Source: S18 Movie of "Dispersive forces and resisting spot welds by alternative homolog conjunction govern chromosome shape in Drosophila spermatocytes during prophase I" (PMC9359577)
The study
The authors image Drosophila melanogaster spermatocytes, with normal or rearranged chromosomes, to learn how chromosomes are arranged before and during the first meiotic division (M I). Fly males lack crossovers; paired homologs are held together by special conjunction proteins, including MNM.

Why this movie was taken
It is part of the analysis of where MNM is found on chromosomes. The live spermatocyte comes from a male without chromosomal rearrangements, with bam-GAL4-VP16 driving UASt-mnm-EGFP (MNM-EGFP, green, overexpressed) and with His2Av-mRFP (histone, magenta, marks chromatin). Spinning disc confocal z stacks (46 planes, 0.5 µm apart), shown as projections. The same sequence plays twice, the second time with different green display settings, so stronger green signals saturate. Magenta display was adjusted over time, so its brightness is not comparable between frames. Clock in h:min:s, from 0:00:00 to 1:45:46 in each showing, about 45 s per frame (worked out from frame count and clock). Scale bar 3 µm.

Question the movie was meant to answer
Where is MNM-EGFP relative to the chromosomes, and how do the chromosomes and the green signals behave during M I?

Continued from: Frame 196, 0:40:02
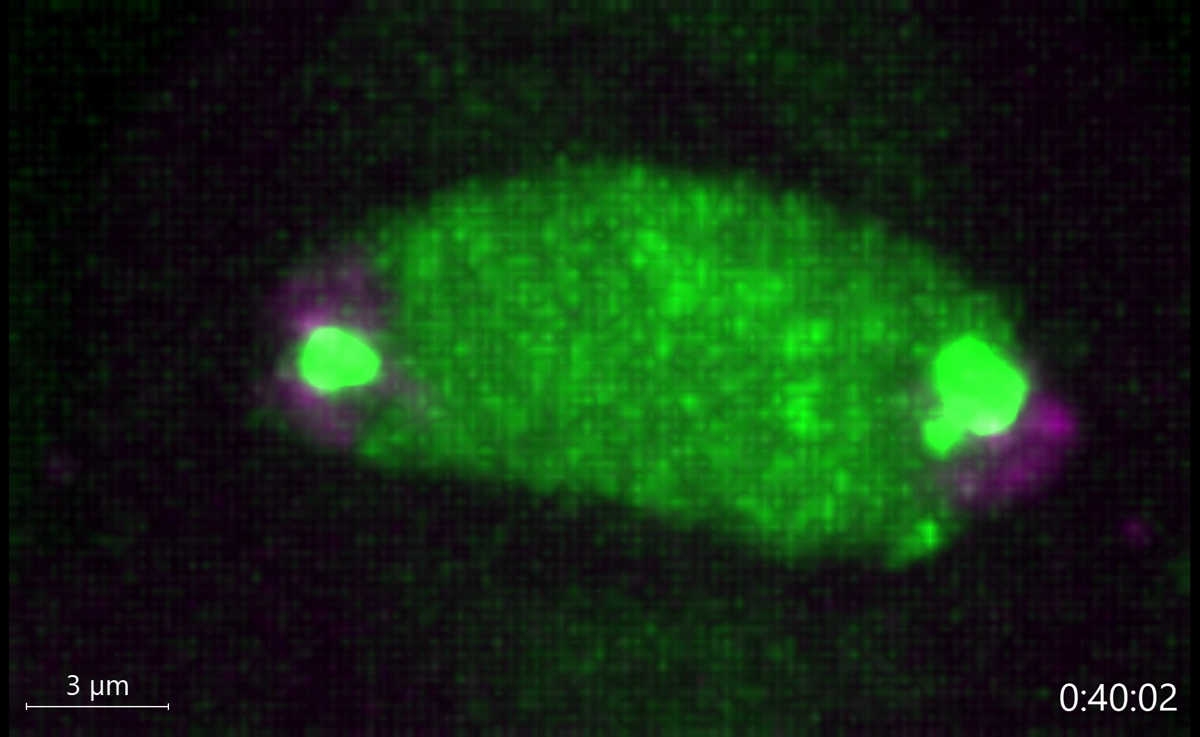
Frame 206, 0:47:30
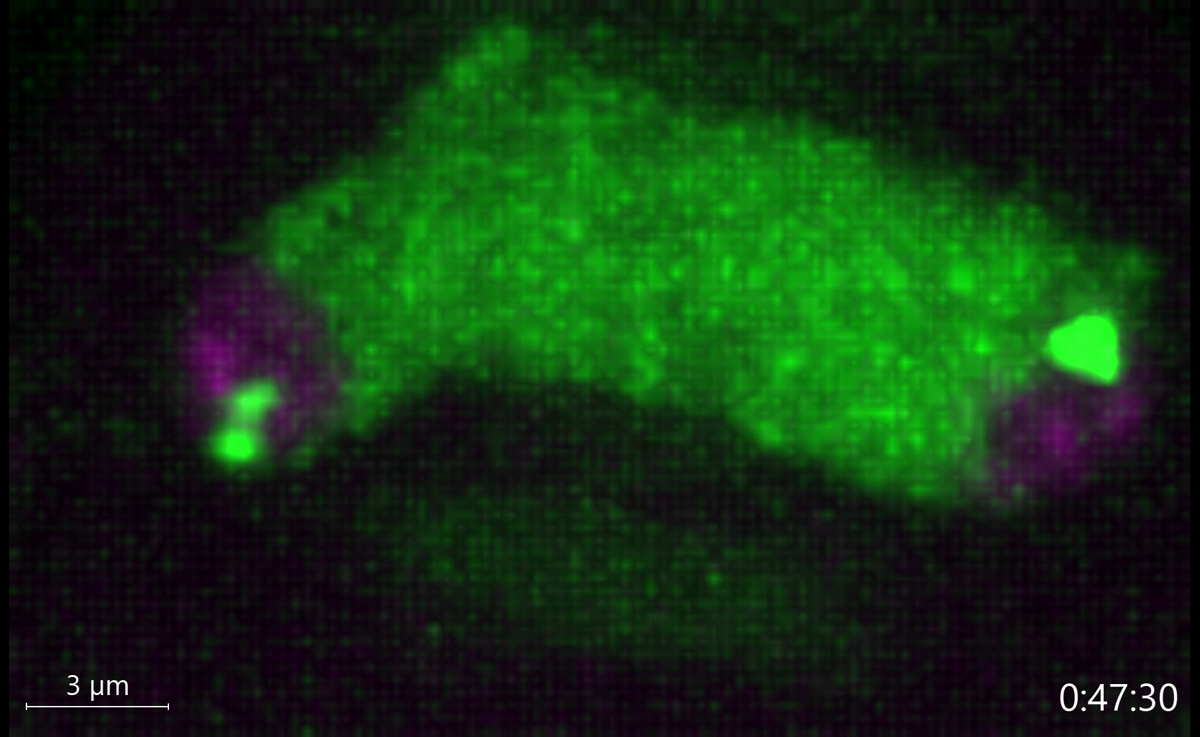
The spermatocyte is in late anaphase I, with slow spindle elongation following the rapid X-Y split. The chromatin groups go from about 14 to 15.5 µm apart by 0:43:46, then to almost 17 µm by 0:47:30. This steady rate of roughly 0.4 µm/min is a small fraction of the earlier speed, as expected for anaphase B.

The residual MNM-EGFP deposits keep eroding but stay with the chromatin. One shrinks from about 2 to 1.5 µm, its small side piece lost or merged by 0:41:32. The other slips to the edge of its group by 0:42:17, lengthens and by 0:47:30 resolves into two small foci, perhaps separate sites on the chromosomes or one deposit breaking up. The weaker display shows that the losses are large, with the dimmer deposit's peak down to about a quarter.

The released pool stays bright and sharply bounded, still fitting membrane retention, but is largely excluded from the chromatin it left, so it does not readily rebind there.

From 0:42:17 the MNM-filled region becomes concave on one side and bulges opposite, while its mid-width falls only from about 7.2 to 6.7 µm. The elongating spindle may therefore be buckling within the cell, although one-sided furrow ingression could also do this.

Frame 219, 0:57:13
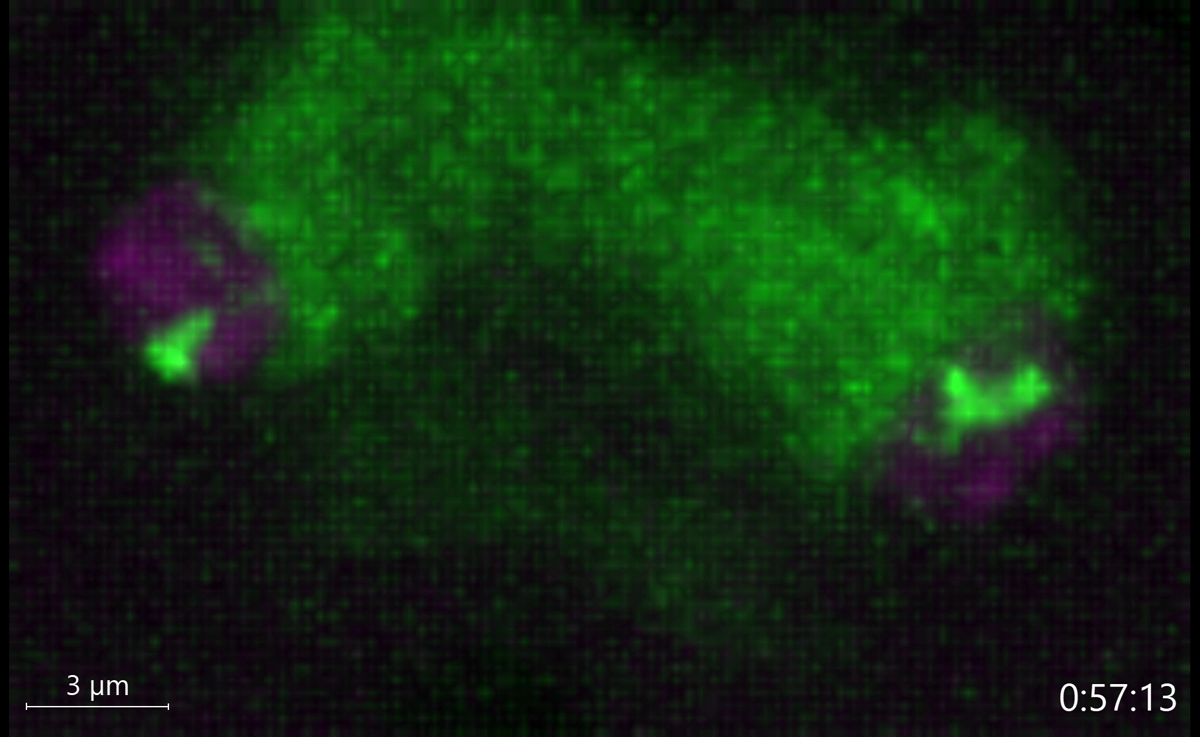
The spermatocyte moves from late anaphase into telophase I: the spindle no longer pushes the chromatin groups apart, which stay about 17 µm from each other, while the left-over MNM-EGFP spreads and the compartment holding the released pool starts to leak.

The compact 1.5 µm deposit notches by about 0:50:30, then becomes a thinner crescent some 2.3 µm long, with faint histone now on both sides. The chromatin is probably loosening around it, drawing MNM out along the chromosomes it still binds. At the other group, the two foci remain connected and shorten into one wedge, favouring a single reshaping deposit over separate sites. Both deposits outlast the fading seen in the weaker display by 0:50:52, so release is slower than that display suggested.

The haze stays fairly bright and bounded until about 0:54:14, then dims and loses its sharp edge by 0:57:13, most on the concave side midway. This fits breakdown of the spindle membranes and dilution into cytoplasm. The bend deepens, and by about 0:57 a notch shows in the cell's edge on the concave side, which gives some support to furrowing there, but without clear two-sided pinching buckling is not excluded.

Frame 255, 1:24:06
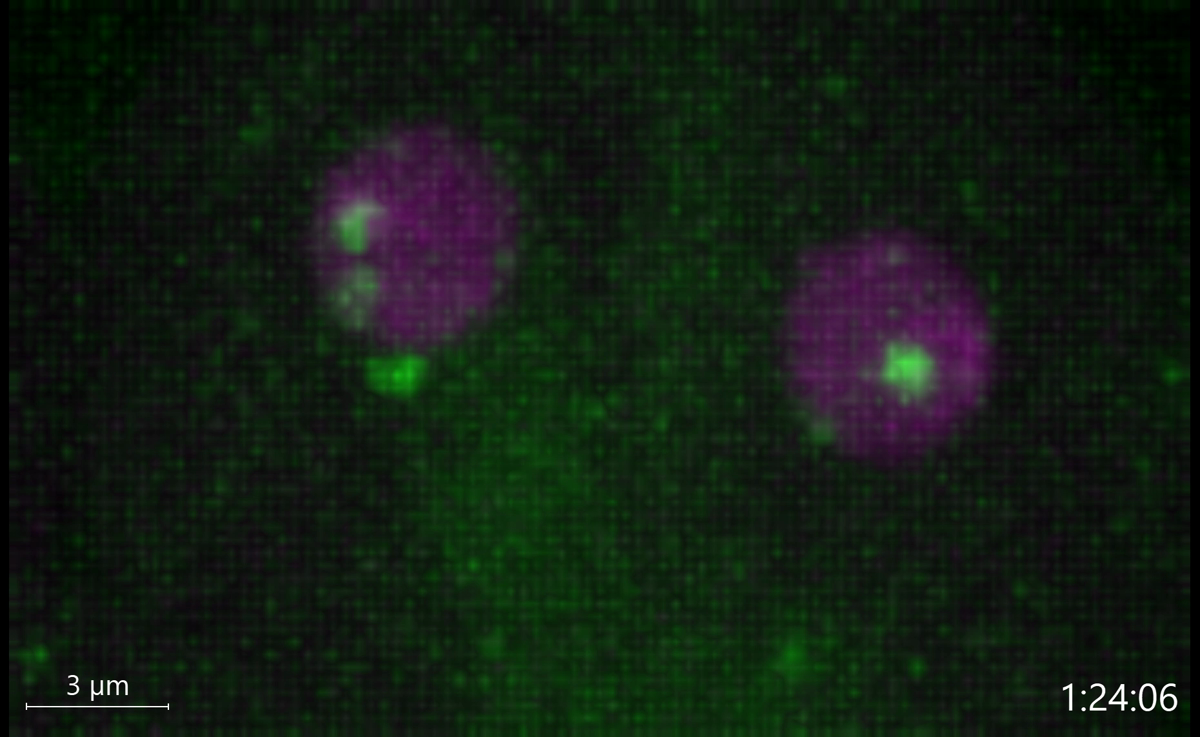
The spermatocyte completes telophase I and rebuilds two nuclei, each enclosing residual MNM-EGFP inherited on its chromosomes. The released pool is mostly gone by 1:01:42 and only a faint cytoplasmic haze by 1:06:11, as expected once the spindle membranes open. His2Av-mRFP fills both nuclei to a smooth edge by then, and they swell from about 4 to over 4.5 µm, fitting decondensation and import.

The crescent deposit stretches into a strand nearly 3 µm long, becomes beaded by 1:10:40, dims, then ends as a 1 µm focus. MNM is probably drawn out along decondensing chromatin, then lost or regathered, perhaps at rDNA; rotation could shorten the strand too. The other deposit fades into two patches. Nuclear MNM therefore persists far more clearly than the weaker display could show.

The nuclei approach from 17 to 10 µm, mostly between 1:06:11 and 1:19:37, so repositioning follows loss of the spindle compartment. The notch in the cell's edge between them, clear until about 1:11, is no longer seen afterwards, so a furrow there may have regressed or turned out of view. Discrete cytoplasmic spots appear by 1:06:11 and change position too much to track individually.

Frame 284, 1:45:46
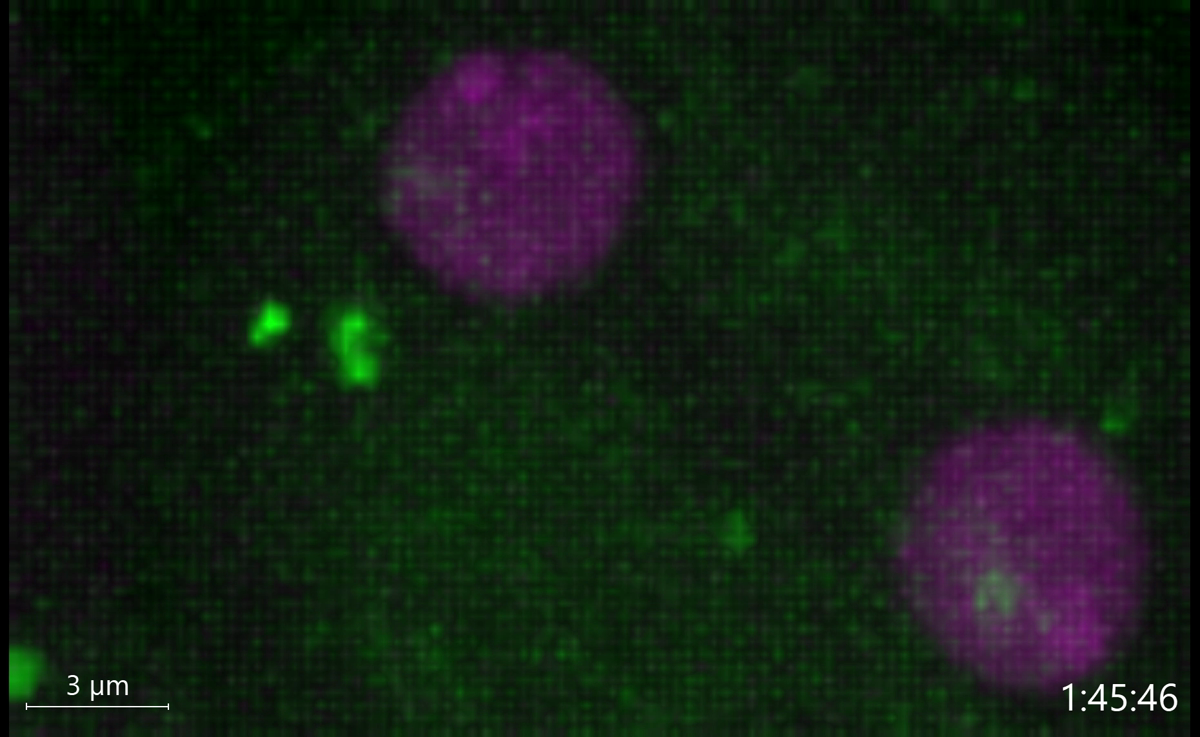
The two nuclei move deeper into the interval between the meiotic divisions, losing most of the MNM-EGFP they inherited. Each swells from about 4.4 to 5.3 µm, fitting continued import and chromatin decondensation. His2Av-mRFP neither condenses nor leaks out, so meiosis II has not begun.

The 1 µm MNM focus in one nucleus broadens and dims to a weak patch. In the other, a patch at the edge fades almost completely, while brighter spots come and go beside and over the nucleus. One of the two patches I called a fading deposit was therefore probably a cytoplasmic particle overlying it. Bright cytoplasmic particles persist as the nuclear signal falls, so uniform bleaching cannot explain the loss; degradation or dispersal is more likely.

The nuclei part from about 10 to 13.5 µm by 1:42:02, then stop. One moves away from a two-lobed particle it had touched in projection, leaving it 2 µm behind, which argues against tethering. Its identity, MNM aggregate or autofluorescent organelle, stays open.

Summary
Conjunction proteins hold the spermatocyte's homologs together until anaphase I. In late prophase I (0:00:00), overexpressed MNM-EGFP forms one large body, probably at the X-Y pair, and smaller foci near autosomal territories. From about 0:03:44 the nuclear envelope becomes permeable, soluble His2Av-mRFP drains out and chromatin condenses with MNM foci still on it. In prometaphase I the bivalents gather by 0:15, then oscillate, probably through kinetochore attachment and correction, and the large body travels with them.

Anaphase I starts just after 0:35:33 (the replay's clock runs about 20 s behind the first showing). Chromatin leaves in steps, and by 0:37:03 MNM begins to flood a spindle-shaped region, probably kept there by membranes. Separase cleavage of UNO is the likely trigger but is not shown. The large body lags, stretches and divides by 0:39:17. The chromatin groups reach about 17 µm apart by 0:50. The haze leaks away between 0:54 and 1:06 as two nuclei form, which then swell. Their residual MNM fades by 1:45:46, before any sign of meiosis II.

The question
The movie answers partly. Where and when MNM sits is fairly clear: MNM-EGFP is concentrated in a few deposits that overlap or move with chromatin, not spread along it (0:00:00 to 0:35:33). The stronger display reveals the minor foci. At about 0:08:40 a dot and bridge join two autosomal masses, an arrangement the study's S17 movie labels conjoined chr2 and chr3 bivalents. Homologs separate as much MNM becomes diffuse (0:36:18 to 0:37:48). The largest deposit trails, then splits between the two groups (0:38:33 to 0:39:17), and remnants enter both nuclei.

Chromosome identity is otherwise less certain. X-Y, autosomes and rDNA are unlabelled, projections cannot prove contact, and saturation hides changes within deposits. Overexpression may enlarge or add deposits and links, so normal MNM distribution and linkage function cannot be inferred.

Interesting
1. The large body trails, stretches and breaks after other chromatin has parted (0:37:48 to 0:39:17). Excess MNM may be a cohesive bridge delaying X-Y separation. Confidence is moderate: this is one cell without a control, but similar stretching and slight lag were reported before (PMC6538143). Compare anaphase timing across MNM doses with X and Y labelled, and sever the bridge by laser.

2. Released MNM fills a sharply bounded region, yet hardly enters the chromatin it left (0:37:48 to about 0:54). Membranes may confine it while UNO cleavage prevents rebinding; in other work a lamin-bearing envelope surrounds this spindle through anaphase I (PMC5004606). Confidence is good for confinement, low for the mechanism. Image a membrane marker, bleach part of the pool to measure mobility, and use separase-resistant UNO.

3. A rounded piece leaves the large body, reaches other chromatin at 0:16:08 and one frame later a matching focus lies against the autosomal dot (0:05:59 to 0:21:22). Excess MNM may transfer between bivalents, the piece may mark the weakly labelled fourth bivalent, or it may overlie chromatin only in projection. Confidence is low because it jumps about 2 µm between frames. Photoconvert MNM in the body and follow it in faster, unprojected stacks with labelled chromosomes.

